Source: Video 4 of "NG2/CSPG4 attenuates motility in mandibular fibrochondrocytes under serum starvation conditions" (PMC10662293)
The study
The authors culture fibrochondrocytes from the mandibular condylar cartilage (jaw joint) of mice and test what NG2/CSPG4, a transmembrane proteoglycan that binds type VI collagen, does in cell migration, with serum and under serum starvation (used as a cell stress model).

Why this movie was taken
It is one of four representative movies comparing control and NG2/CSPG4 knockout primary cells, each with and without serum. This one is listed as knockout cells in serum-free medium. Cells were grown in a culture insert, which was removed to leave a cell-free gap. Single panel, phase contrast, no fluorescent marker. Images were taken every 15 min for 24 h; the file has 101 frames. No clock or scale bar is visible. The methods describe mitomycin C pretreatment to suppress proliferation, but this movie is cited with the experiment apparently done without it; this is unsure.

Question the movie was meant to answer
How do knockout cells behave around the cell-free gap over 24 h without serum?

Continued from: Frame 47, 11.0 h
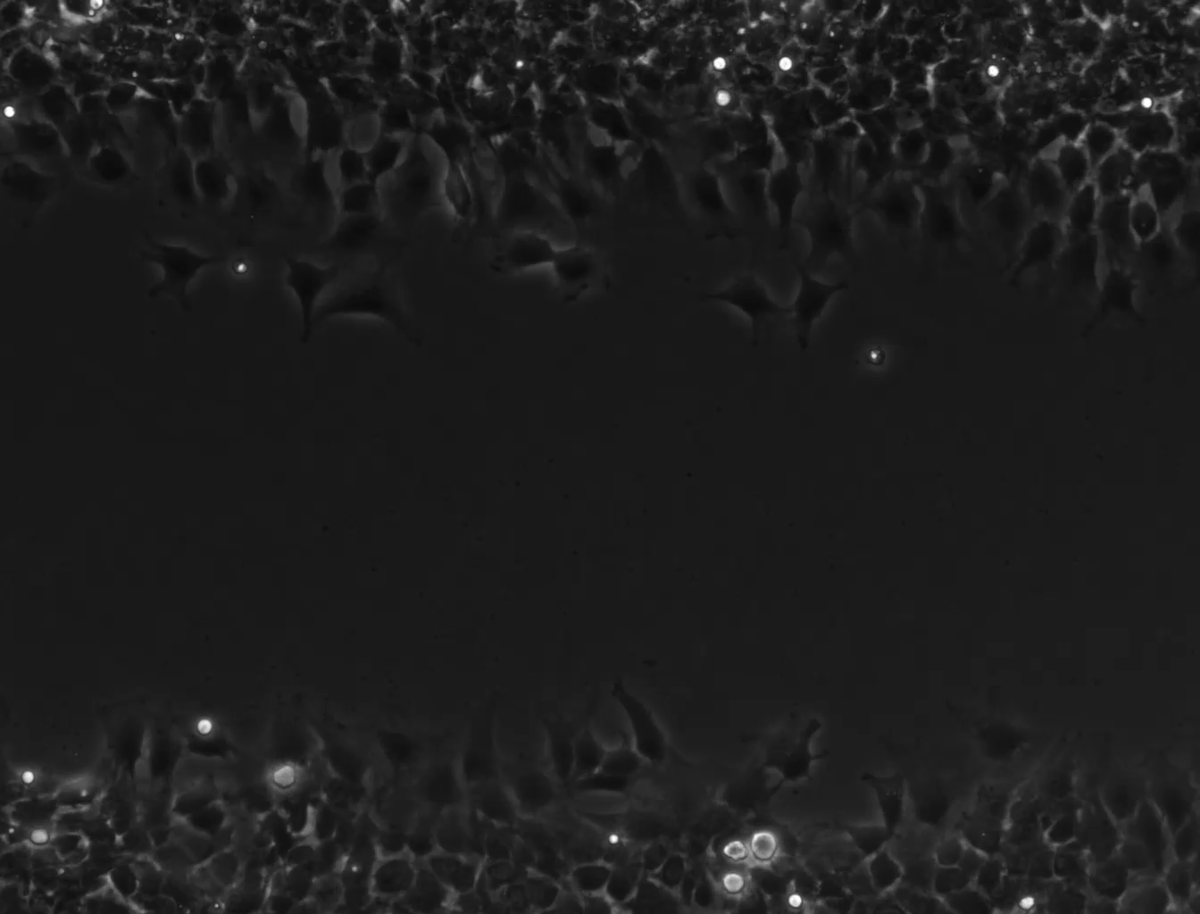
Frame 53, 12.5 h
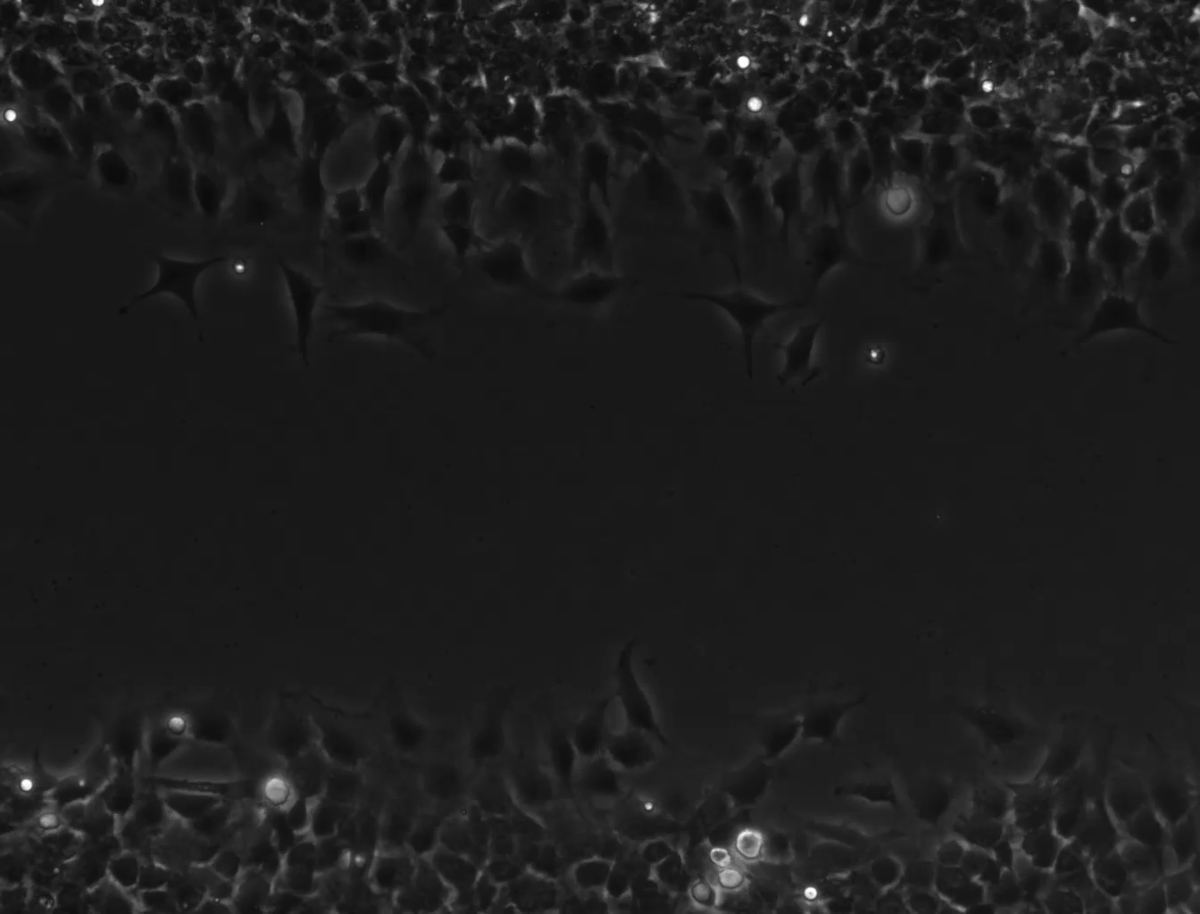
Serum-starved knockout cells at the upper front are loosening from one another, and one turns that freedom into forward movement. Of two lead cells joined by their processes, one swings its axis toward the gap from 11.8 h, breaks contact by 12.2 h and ends roughly a body length ahead. Its partner extends a long process into the gap but barely moves its body, as though protrusion outpaces rear release. The daughters born at 10.8 h stay tethered to 11.5 h and are apart by 11.8 h, consistent with a late-cut midbody, with crawling probably helping to pull them apart.

Division continues: an upper-sheet cell rounds at 11.5 h, pairs by 11.8 h and flattens, while another near the margin retracts at 12.2 h and is refractile by 12.5 h, probably entering mitosis. An elongated cell at the upper margin also divides, its spindle probably across the margin: it rounds at 11.3 h, is two bright beads in line at 11.5 h and two dark, flattened cells from 11.8 h.

In the lower sheet, a lead cell stretches forward while openings between stretched neighbours suggest tension across weakened contacts. Clustered refractile cells persist unsplit. The gap remains wide.

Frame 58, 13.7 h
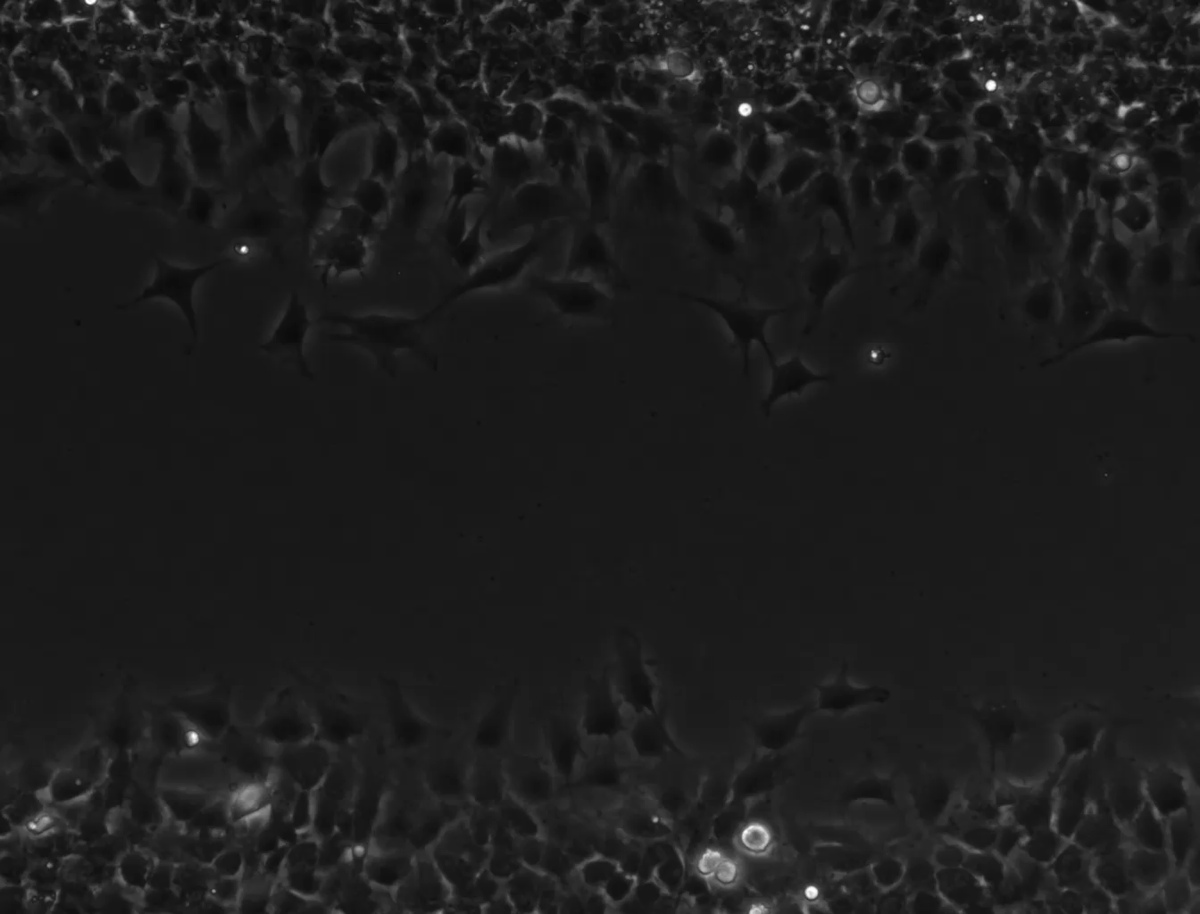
The serum-starved knockout cells spend much of this interval reshaping and renewing contacts, so the fronts gain only slowly. At the upper front, the lead cell that broke from its partner draws in to a compact, ragged shape by 13.0–13.2 h, then spreads new processes and ends only part of a body length farther on, now touching its partner's long process. Such retract-and-respread cycles suggest that adhesions turn over without one stable front. Another edge cell stretches obliquely out of the sheet, while a neighbouring lead cell withdraws its long forward process.

The cell rounded at 12.5 h divides: at 12.7 h it is two refractile bodies joined by a narrow bridge, and both have flattened by 13.0 h. A spiky-edged cell at the margin from 13.4 h could be ruffling, rounding or dying.

In the lower sheet, a thin cell spanning an opening recoils by 13.4 h, probably releasing its far grip under tension. The adjacent refractile cell loses its round shape then, so re-spreading or collapse is possible. The clustered refractile cells still do not flatten.

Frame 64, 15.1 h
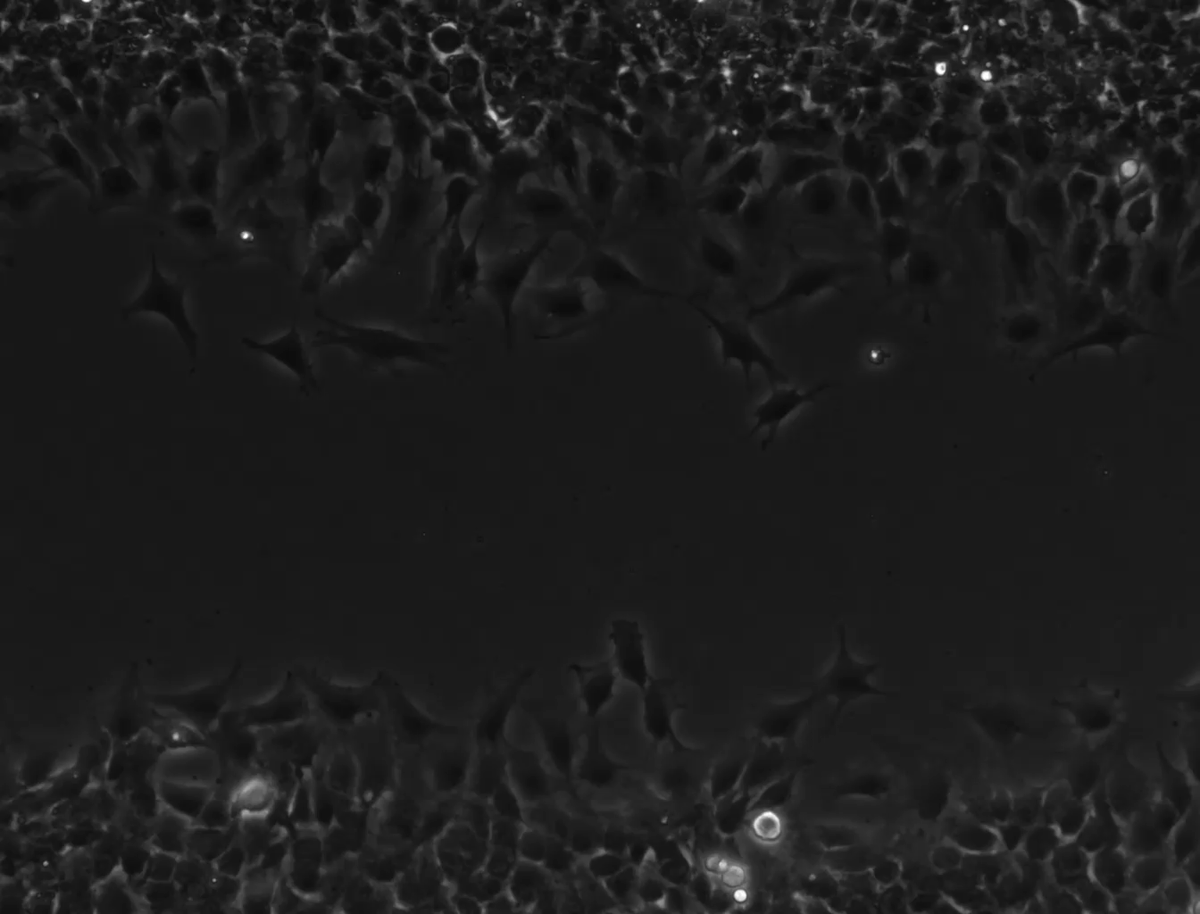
The knockout cells at both fronts are releasing their rears and rebuilding their leading ends. Individual leaders gain little, but together the two fronts take up about 5% of the original gap in these 1.4 h, a little faster than their average. In the lower sheet, a lead cell lying along the margin becomes star-shaped and holds a forward process from about 14.2 h, but its body hardly moves. To one side of it, two edge cells lose the long tails tying them to the sheet, probably as rear adhesions let go. Another lower lead cell swaps a pointed tip for a blunt front while openings widen around it.

At the upper front, the oblique cell shortens and compacts by 14.4 h, then sends a new process into the gap. The spiky cell seen at 13.7 h re-spreads into an elongated cell, arguing against death. The foremost cell gains about half a body length, its partner stretching behind.

Division continues: a lower-sheet cell rounds by 13.9 h, is a pair at 14.4 h and has flattened by 14.6 h, and an upper-sheet cell is lobed at 13.9 h and flat by 14.2 h, probably also dividing. One of the clustered refractile cells crumbles into small beads from 14.6 h, favouring death, while its neighbours stay bright.

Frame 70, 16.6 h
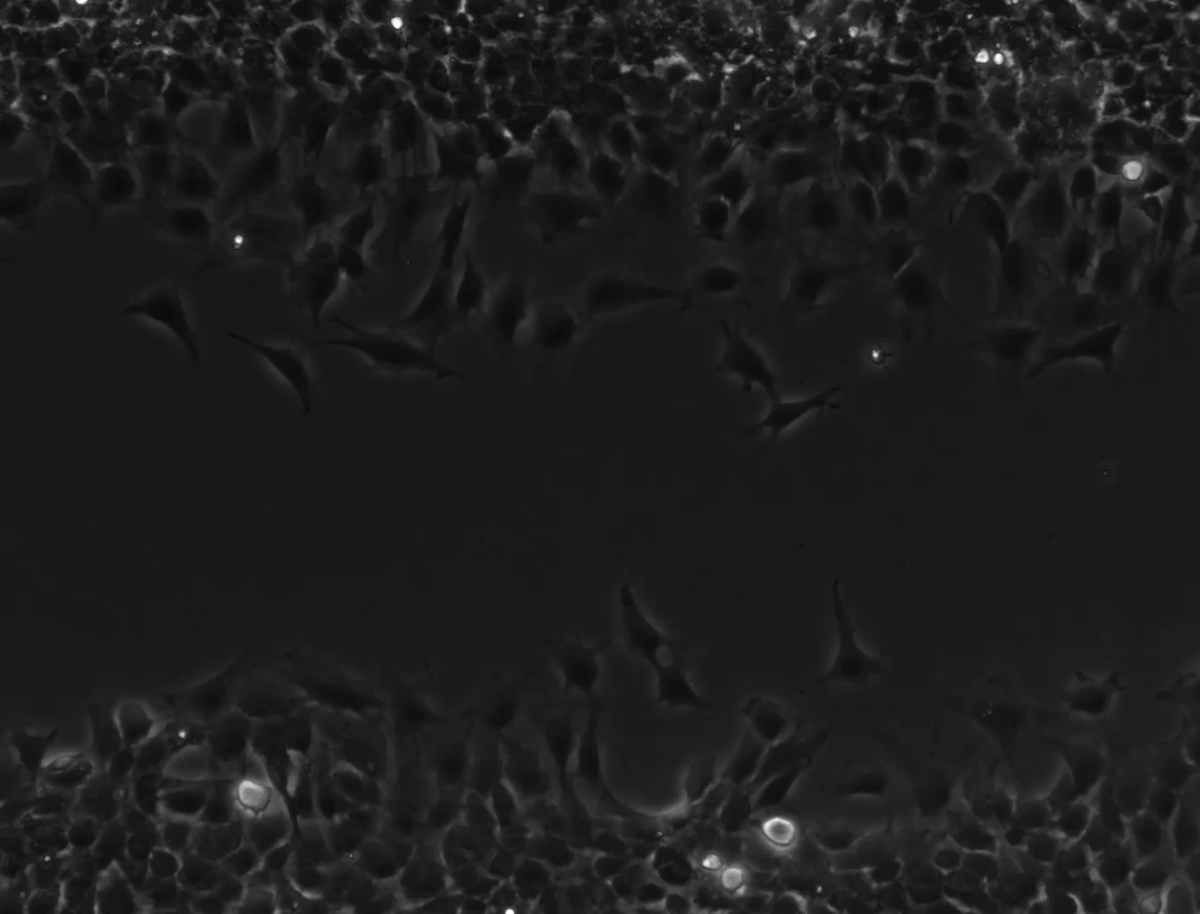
The serum-starved knockout cells are sharpening their polarity, shedding rear and side attachments while their bodies advance little. At the lower front, the star-shaped cell keeps several processes to 16.1 h, then loses most side arms and by 16.6 h has one long process pointing into the gap, as though one protrusion has won. Nearby, the blunt-fronted cell narrows to a point, gaining about half a body length. At the upper front, the rear partner of the foremost cell releases its long tail by 16.3 h, and two other lead cells simplify to elongated shapes.

Behind the lower leaders, the opening grows into a smooth arc. A bright, folded edge appears there from 15.8 h, probably a cell recoiling as contacts fail under tension.

Division continues in the upper sheet: one cell rounds by 15.6 h, pairs at 15.8 h and is flattening at 16.1 h. Its refractile neighbour stays round without splitting, favouring arrest or death.

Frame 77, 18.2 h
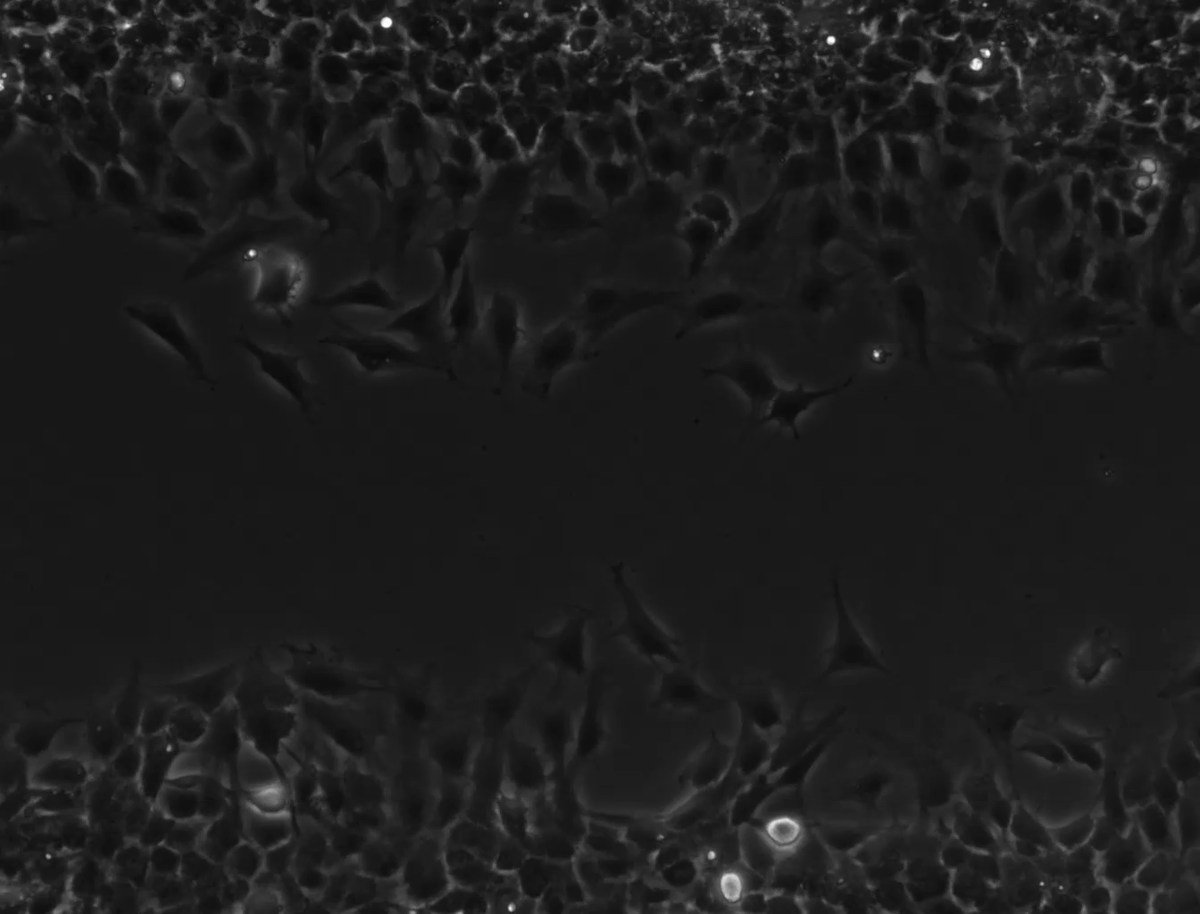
The serum-starved knockout cells keep their polarity without their leaders travelling far, and much of the upper front's gain comes from cells behind. At the lower front, the cell with one long forward process settles into a triangle with a broad rear, yet its tip and body barely move, so protrusion may be outpacing traction or rear release. Upper-front followers push between the leaders, while the foremost cell stays nearly in place. Its partner draws in by 17.0 h, then re-spreads sideways.

A lower-margin cell rounds from 16.6 h, is tightly refractile at 16.8 h and has flattened by 17.3 h, probably another division. The upper-sheet cell I read as arrested or dying is still one ball at 17.3 h and two similar bodies at 17.5 h, so delayed division is now plausible, although neither has spread.

Another lower edge cell stretches, then compacts by 18.0 h while an opening widens behind it, suggesting lost rear attachments. An upper edge cell gathers into a bright crescent with spiky edges from 17.8 h, possibly retraction or early rounding. The lower folded edge thins into taut strands.

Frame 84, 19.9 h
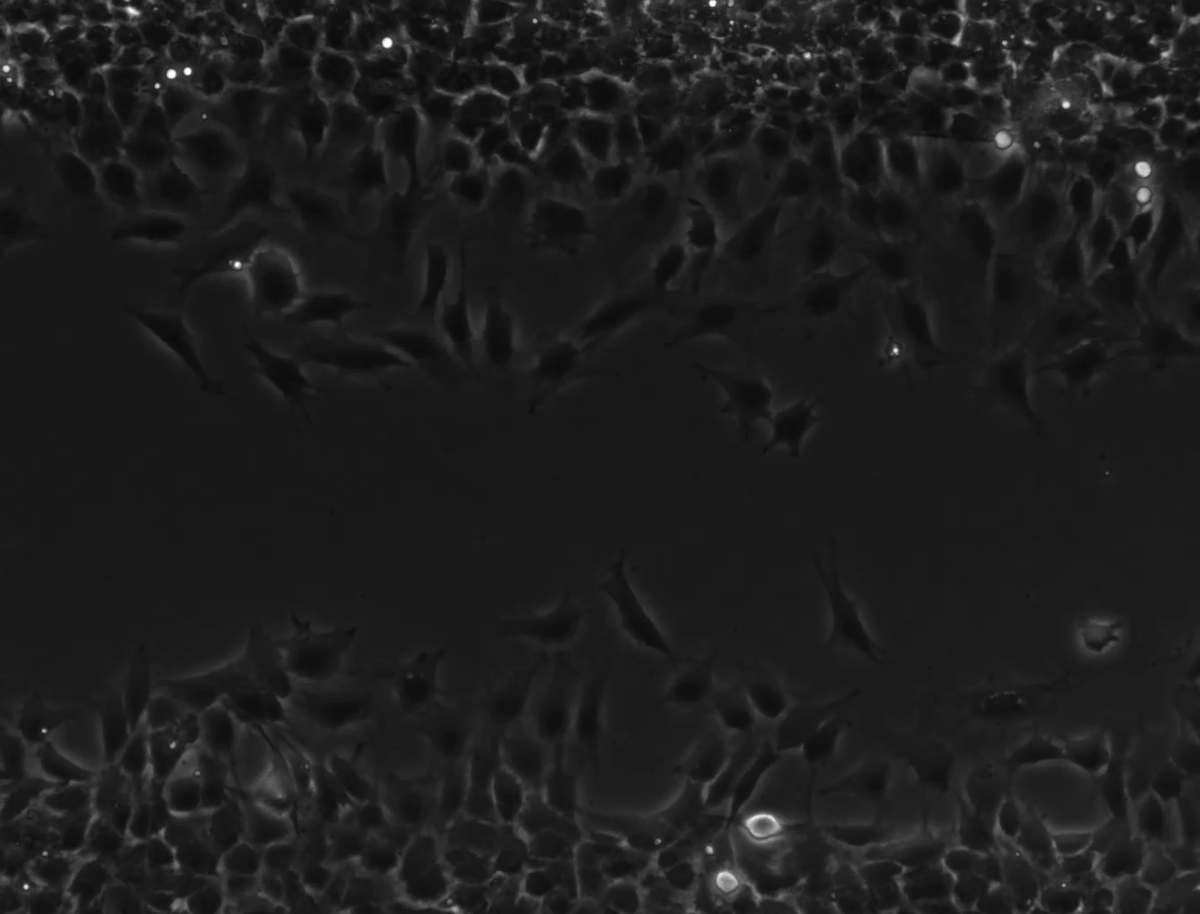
The serum-starved knockout cells are rebuilding their front-rear axes, and only some turn this into travel. At the lower front, the triangular cell draws in its broad rear from about 18.7 h and becomes a spindle whose body and tip both edge forward, consistent with rear release letting traction move the body. A neighbouring leader instead swings its axis along the margin. At the upper front, a star-shaped edge cell extends toward the gap by 19.2 h, while the foremost cell loses its long trailing arm, sprouts short processes all round and gains under half a body length.

The bright crescent cell flattens by 19.4 h without splitting, so it was probably retracting and then re-spreading. A lower edge cell spreads at 18.7 h but is round by 19.7 h, fate unknown.

The paired bodies I called a possible delayed division become smooth, brighter balls and still do not spread after two hours, so death is again likelier. Another upper-sheet cell rounds from 19.4 h, unsplit. The gap stays wide.

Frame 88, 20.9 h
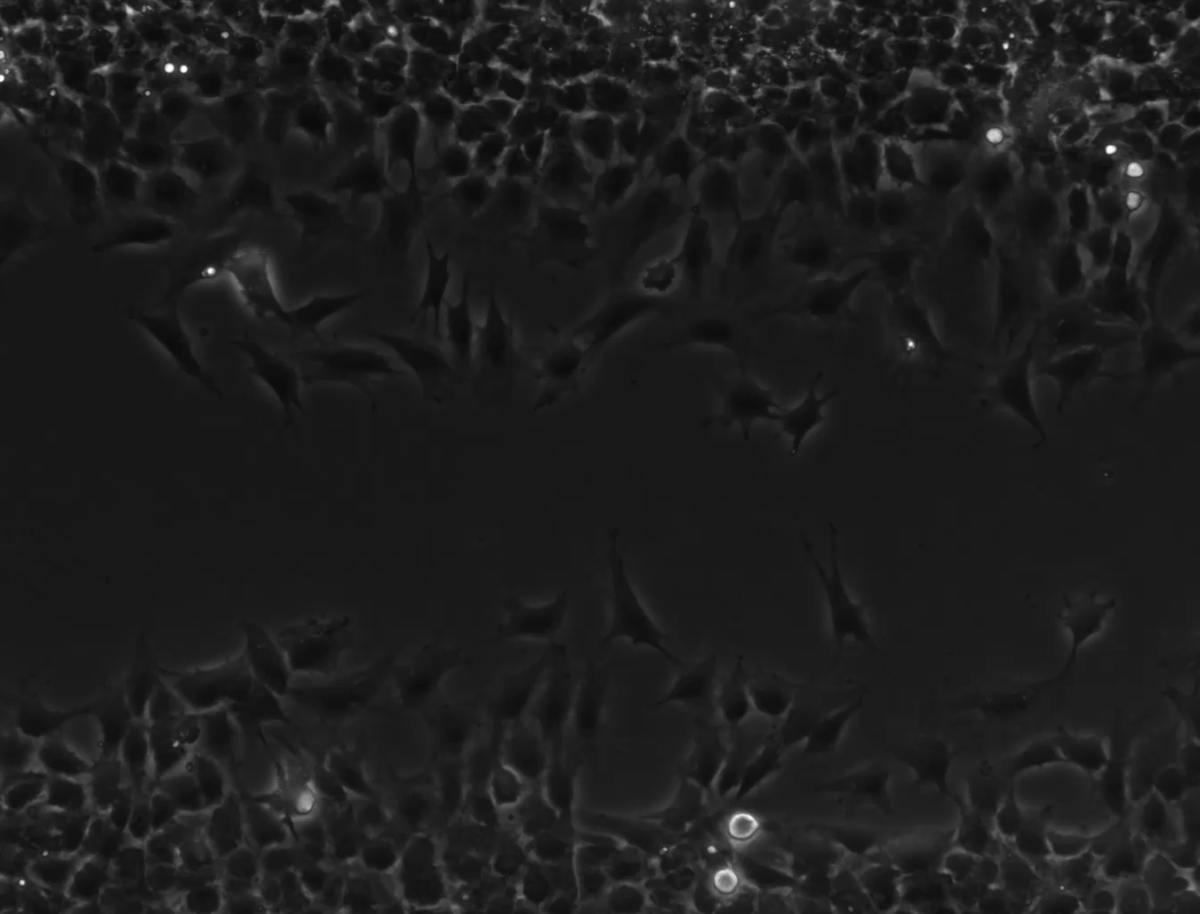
The serum-starved knockout cells can still rebuild a front and rear from a rounded state, although net travel stays small. The lower edge cell that was round at 19.9 h re-spreads by 20.2 h without splitting, so its rounding was probably retraction. By 20.9 h it has a ruffled fan facing the gap and a long tail reaching back to the margin, as though rear adhesion lags behind protrusion. Two lower leaders extend their forward processes, one forking its tip and the other broadening its rear again, while their bodies gain little.

At the upper front, the foremost cell stretches sideways, then becomes star-shaped again, still touching its partner. Another edge cell sharpens toward the gap. A rounded upper-margin cell collapses to a narrow, ragged form after 20.4 h, and a second rounds by 20.9 h, fate unknown.

In the lower sheet, the folded cell gathers into a compact refractile body, consistent with recoil. The paired upper-sheet bodies remain unspread, which further favours death.

